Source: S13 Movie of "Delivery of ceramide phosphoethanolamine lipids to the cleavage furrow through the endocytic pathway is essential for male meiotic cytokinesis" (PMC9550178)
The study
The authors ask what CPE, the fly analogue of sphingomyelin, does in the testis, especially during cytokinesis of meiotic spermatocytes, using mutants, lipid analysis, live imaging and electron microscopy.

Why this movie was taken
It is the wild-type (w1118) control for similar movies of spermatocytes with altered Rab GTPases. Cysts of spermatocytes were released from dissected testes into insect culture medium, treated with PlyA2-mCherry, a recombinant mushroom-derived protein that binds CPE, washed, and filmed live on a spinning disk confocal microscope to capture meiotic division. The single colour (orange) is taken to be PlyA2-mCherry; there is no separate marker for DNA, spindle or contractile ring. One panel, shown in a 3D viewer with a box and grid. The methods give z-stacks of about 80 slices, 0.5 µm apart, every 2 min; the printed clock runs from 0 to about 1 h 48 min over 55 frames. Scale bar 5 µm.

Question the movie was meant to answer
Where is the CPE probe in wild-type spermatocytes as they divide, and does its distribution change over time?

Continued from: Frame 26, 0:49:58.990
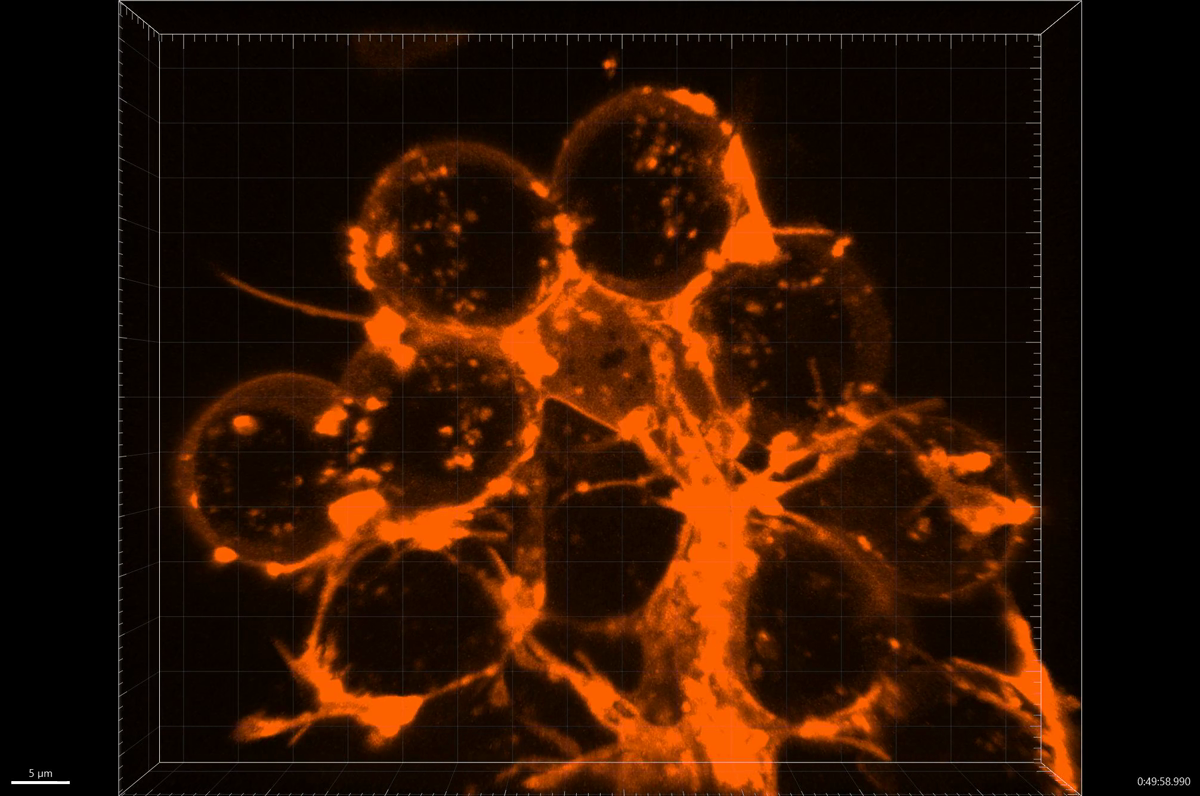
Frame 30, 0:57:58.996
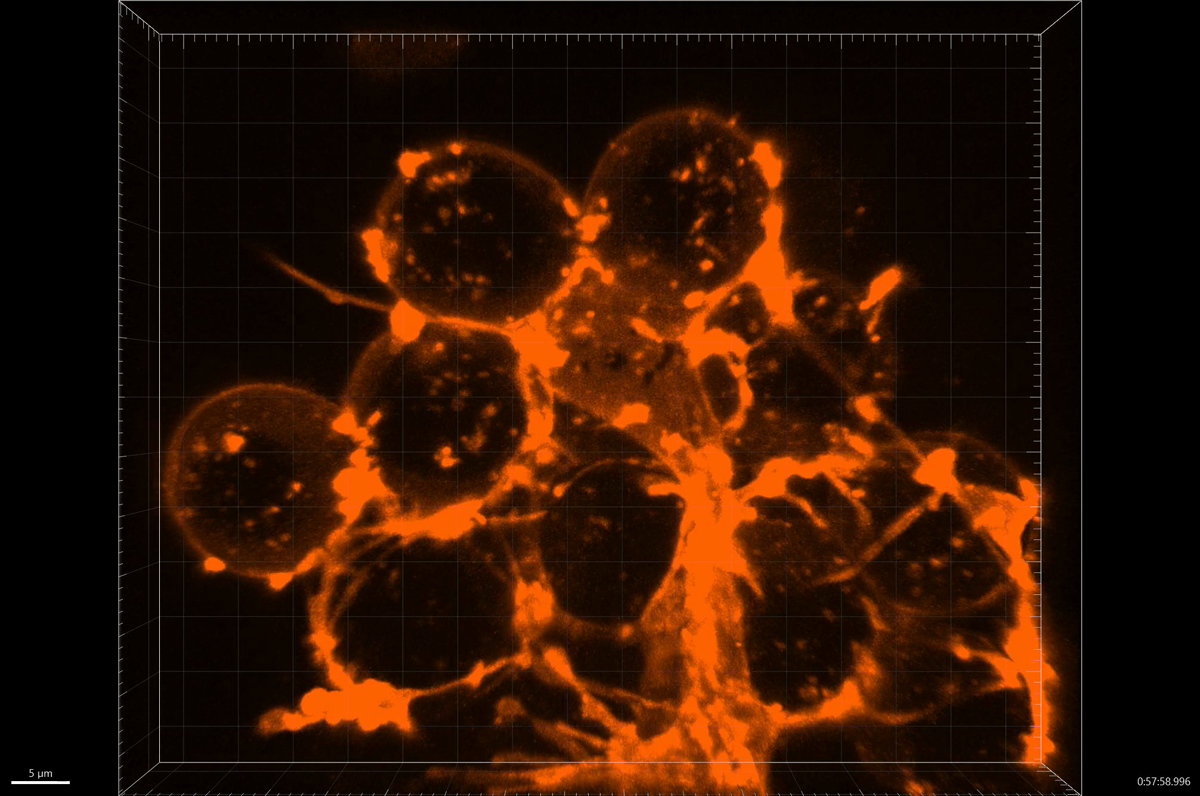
The left spermatocyte is now late in cytokinesis. Its two lobes have become well-rounded, closely apposed daughters, and the PlyA2-mCherry-bright bodies that formed a broad column at 50 min draw into a narrow stack along their junction by 56–58 min. This is the third furrow to gather puncta, which makes the pattern reproducible here. CPE-containing endosomes may be supplying membrane, but squeezed surface material would look similar. In the top pair the daughters separate slightly, while bright material persists at their junction, perhaps around the future ring canal.

The right pair's upper daughter becomes partly covered. Its faint rounded rim on the free side is still there at 56–58 min, but a straight CPE-rich band now crosses it, with puncta on both sides. The band is probably a strand or sheet edge drawn across the cell. A new furrow is unlikely, because no notch is seen in the rim and this daughter formed only about 28 min earlier.

Next to it, the sheet spreads and a membrane loop opens by 56 min. A nearby strand detaches from its bright mass by 54–56 min and shortens, consistent with released tension.

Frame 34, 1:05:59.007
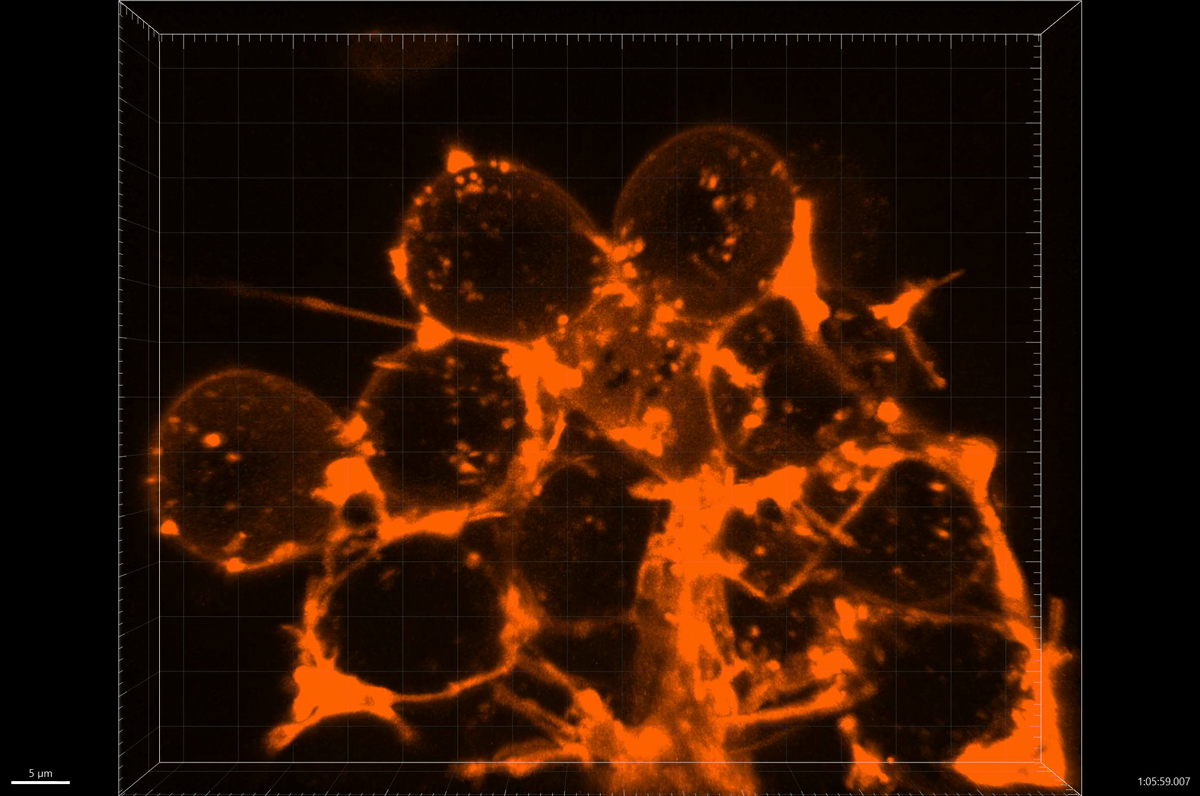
The completed divisions are holding: neither furrow regresses, 24 min after the deep cleft formed in the top pair and 16 min after in the left pair. The top daughters stay round and the free-side gap between them widens, while PlyA2-mCherry puncta persist as a chain along the remaining contact. Since this material outlasts ingression, it is not only membrane in transit to an advancing furrow. It may be endosomes or surface membrane retained near a ring canal, or external material caught in the gap. In the left pair, the stack resolves into a small upper group and a large lower mass, with a gap opening beneath the mass. No daughter elongates, so meiosis II is not evident.

The CPE-rich strands between cells remain mobile. The long thread extends by about 9 µm by 62–64 min, or swings into view, and the membrane loop breaks into a stub and separate bodies by 66 min. At lower right, two rounded compartments gain a clear, straight boundary, but no furrow is seen producing it.

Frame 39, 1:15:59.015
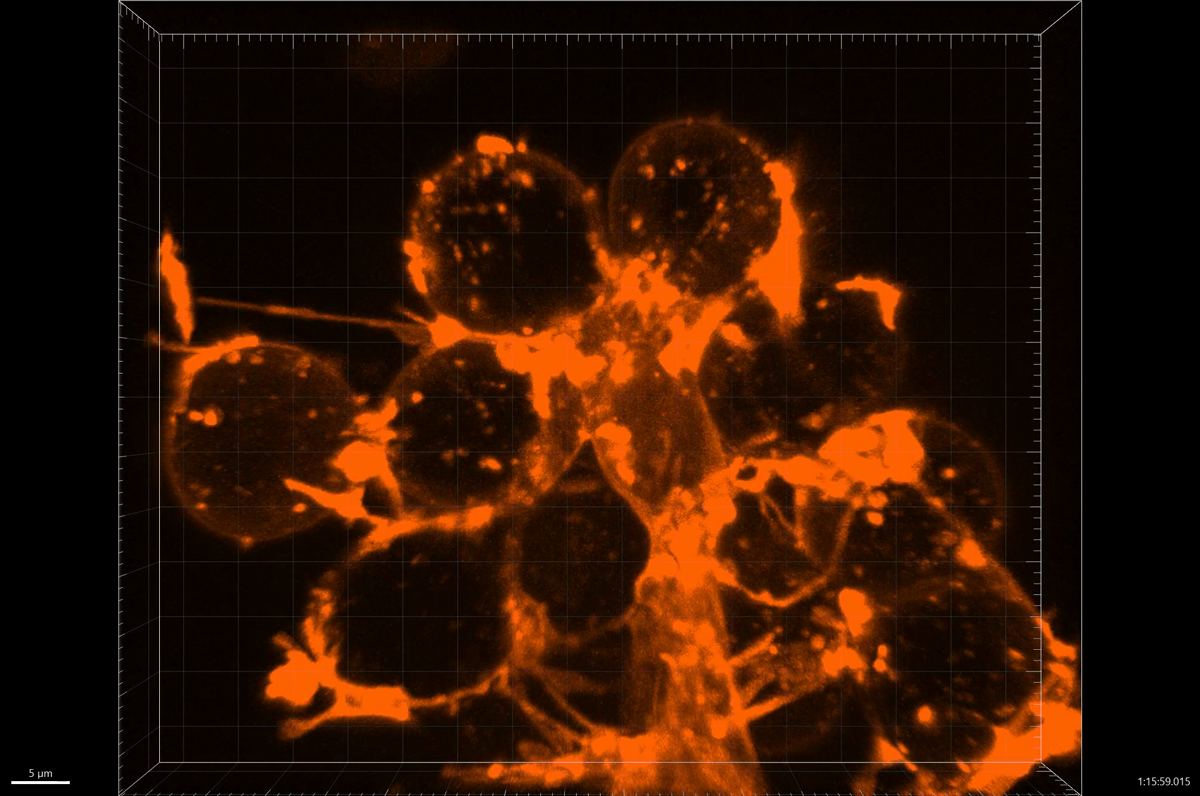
The daughters have settled into a post-cytokinetic state: both clear pairs stay round and apposed, no furrow regresses and no daughter elongates, so meiosis II is still not evident. In the top pair, the PlyA2-mCherry chain at the junction becomes a broader, crowded mass by 74-76 min. This late accumulation, well after ingression, weakens a simple role in feeding the furrow; the mass may be adjoining CPE-rich sheet drawn into the cleft, or endosomes retained near a ring canal.

At lower right, the thick strand beside a rounded cell thins and breaks up from 70 min while the mass at its upper end grows more compact. The cell persists, its faint outline now visible beyond the strand's former position. This suggests that the brightest label is separate material, perhaps cyst-cell remnants, draping weakly labelled germ cells. The right pair's upper daughter fits the same picture: its rounded rim is clear while the band across it fades by 76 min.

The central sheet loses most ring-like vesicles and becomes smooth and taut, while the long thread repeatedly shortens and reappears, more like swinging than steady growth.

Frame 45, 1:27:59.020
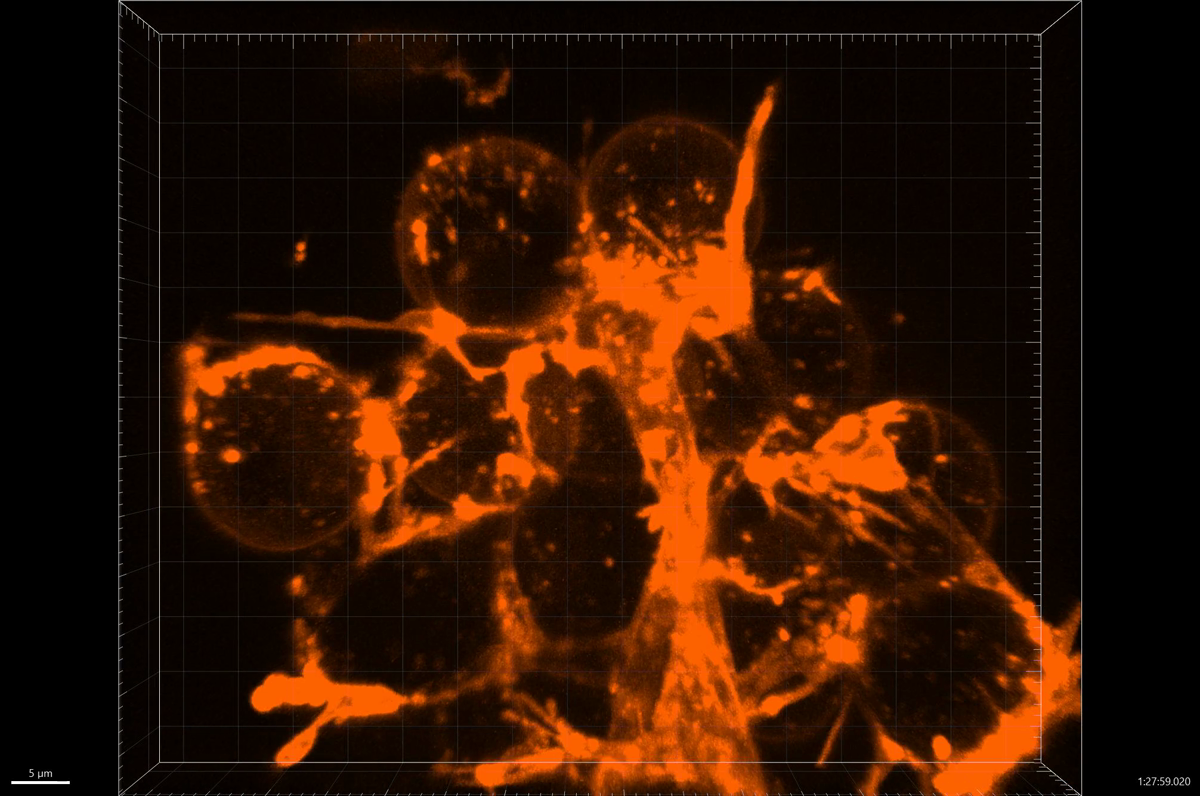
The germ cells remain between divisions while the CPE-rich material around them is reorganised. Both clear pairs of daughters stay round and attached to one another, about 46 and 38 min after their deep clefts formed, with no furrow regressing and no convincing meiosis II elongation. Their PlyA2-mCherry puncta stay scattered, so no new polarised CPE distribution appears.

Beside the upper right daughter, a stout process extends by about 7 µm, mostly by 82 min, without denting the cell. Its base spreads with straight rod-like pieces over the junction mass, making adjoining external membrane a likelier source of that mass than endosomes alone. On the far left, a strand shortens from 82 min and ends as a cap on the left daughter, again fitting surface draping.

The central sheet narrows into a column and bright rounded bodies return from 78 min, so its smooth state was transient. Contraction or folding, perhaps of cyst-cell membrane, could explain this. The right pair's upper daughter is now free of the crossing band and shows a single round outline with no trace of a partition.

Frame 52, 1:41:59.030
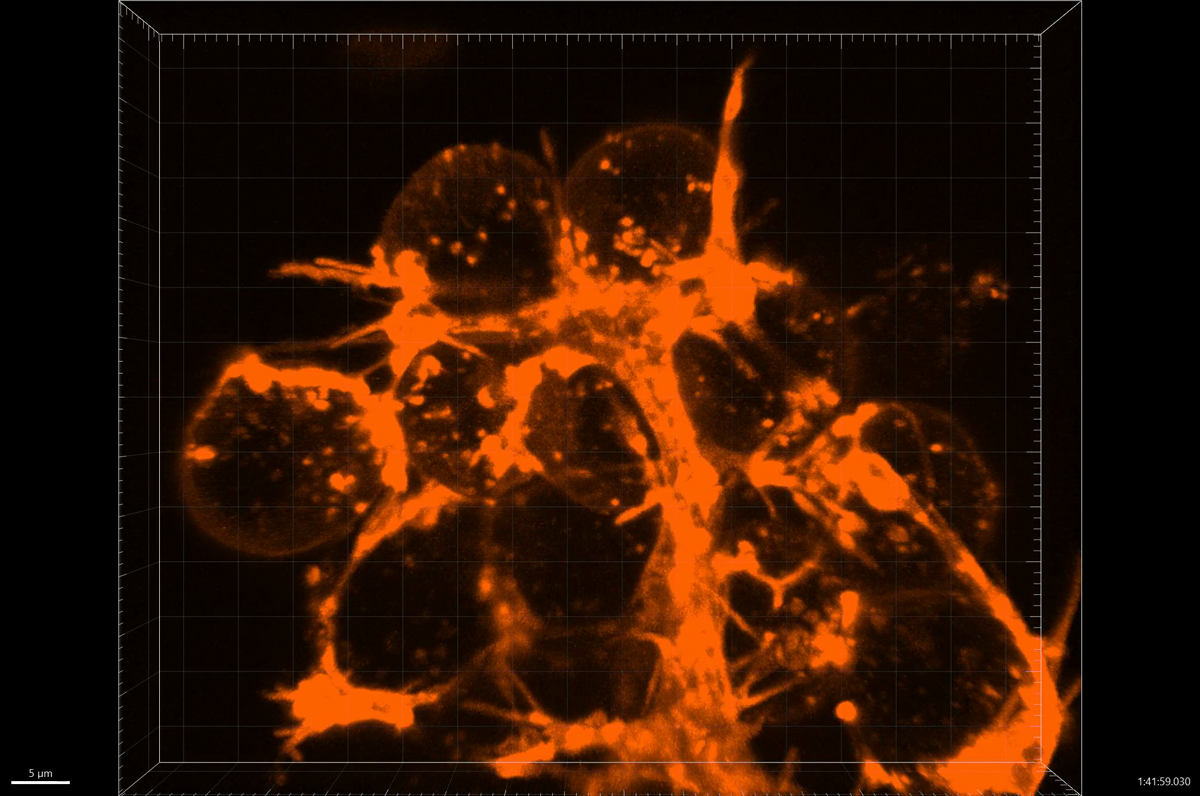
The germ cells stay between divisions while CPE-rich material slides over their surfaces. Both clear pairs remain round and apposed, about 60 and 52 min after their deep clefts, with no furrow and no convincing meiosis II elongation.

On the upper left daughter, a bright body moves down the flank by 1:32. By 1:36 it lies beside the strand node at the cell's base, where spiky processes now project outward. On the left daughter, the cap withdraws from the outer flank but stays thick toward the sister. Both changes favour mobile surface or adjoining membrane over endosomes for the brightest label, perhaps cyst-cell remnants retracting.

At the top pair's junction, the mass thins and its rods disappear, leaving separate rounded bodies just inside the upper right daughter's outline. These could be endosomes the mass had hidden, though depth is uncertain.

By 1:42 a gap separates the central column from a rounded central compartment, which keeps its shape as the column pulls away. That suggests the column drapes this cell rather than forming part of it.

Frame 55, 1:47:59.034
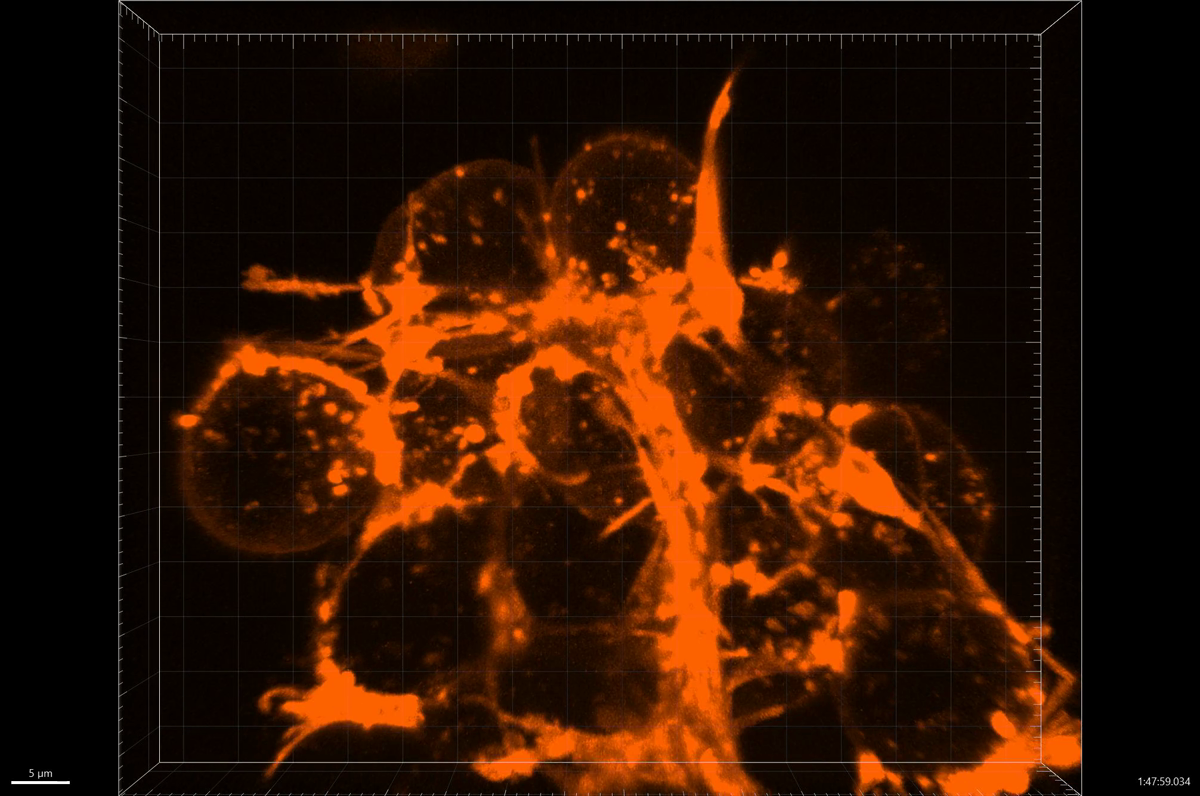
The daughter cells end the movie still paired and round, about 66 and 58 min after their deep clefts, with no furrow regression and no sign of meiosis II. This is the expected schedule: in cultured fly spermatocytes interkinesis lasts about 54 min and meiosis II itself nearly another hour (PMC5957430), so second furrows would not yet be due.

The CPE-rich membrane stays active. By 1:46 a thin process rises about 6 µm from the strand node across the upper left daughter without denting it. A bright body at the left daughter's edge slides to the cap's outer end and protrudes beyond the outline by 1:48, so it is probably surface-bound. The gap beside the central compartment mostly closes by 1:48, so the column's separation there was reversible, as expected for loosely draped membrane.

PlyA2-mCherry still marks faint germ-cell rims and scattered, probably endosomal puncta. Over the movie, puncta repeatedly gathered near furrows and junctions, consistent with CPE-containing membrane delivery but not proof of it, because adjoining external membrane carries much of the brightest label.

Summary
Dividing spermatocytes must add surface membrane while a contractile ring, unlabelled here, pulls in the furrow. Endosomal traffic is known to help supply it. PlyA2-mCherry, added from outside, marked CPE on the germ-cell rims, in internal puncta that are probably endosomes, and most brightly in sheets and strands between cells.

Three round spermatocytes, probably in meiosis I, clearly divided in a staggered order, and a fourth probably did. The lower-right cell notched at 20–22 min and was two apposed compartments by 28 min. The right cell lengthened by 14 min, notched at 26 min and was deeply cleft by 30 min. The top cell notched at 32–34 min and was deeply cleft by 42 min. The left cell was indented at 42–44 min and had two lobes by 50 min. In the three clear divisions, puncta entered both daughters and gathered beside the cleft, while the furrow membrane stayed faint. The top and left pairs then remained round and apposed to 108 min, without regression. Meiosis II was not seen and was not yet due, since interkinesis lasts about 54 min and meiosis II nearly another hour (PMC5957430). A CPE-rich band crossed the right pair's upper daughter from about 54 min and cleared by 82–88 min, leaving it round. The bright membrane between cells kept extending, retracting and sliding.

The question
The movie answers this partly. Before division, the CPE probe lies on the plasma membrane and in scattered puncta (0 and 22 min). Its distribution does change: puncta gather beside the cleft at 28–30 min in the right cell, at 46–50 min in the top pair, and in a column, then a stack, at 48–58 min in the left pair. No continuous equatorial band forms. Afterwards, scattered puncta persist and bright material remains at the junctions (76 and 108 min). This fits CPE-rich endosomes visiting furrows. This movie alone shows neither their identity nor fusion, and adjoining external membrane confuses the junction signal. In the study's companion Rab11 movie, however, furrow puncta with the probe also carry EYFP-Rab11, and the authors' later review describes CPE as endocytosed and delivered to the furrow (PMC9776629). The movie cannot show whether CPE is required.

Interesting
1. The brightest CPE-rich membrane seems separate from the germ cells. It slides over daughters without denting them, and the column separates from a rounded compartment (102 min), then mostly closes up. In the companion Rab11 movie similar sheets lack the EYFP that fills the germ cells. It may be cyst-cell remnants. Fairly confident it is separate, unsure of its origin. Test: a membrane-GFP driven only in cyst cells.

2. Material stays at the top pair's junction long after ingression and thickens at 74–76 min. It could be endosomes held near a ring canal, or trapped external membrane. In the companion movie, Rab11-positive puncta stay at a junction for about 30 min after furrowing, so endosomes are likely part of it, but the late thickening could be external. Moderate confidence. Test: co-image Rab11, a ring-canal septin and a cyst-cell membrane marker.

3. Furrows start about 20 min apart here, against about 15 min among cells of the companion cyst, so the stagger is only modest. The right cell is the odd one: it stayed oval for about 12 min before notching, against 2–4 min in the top cell, 6–8 min in the left and about 7 min in earlier work (PMC4631508). Strands may have stretched it before anaphase, or its anaphase was slow. The delay is clear, its cause is not. Test: film tubulin and histone markers in intact cysts, and cut the strands by laser.

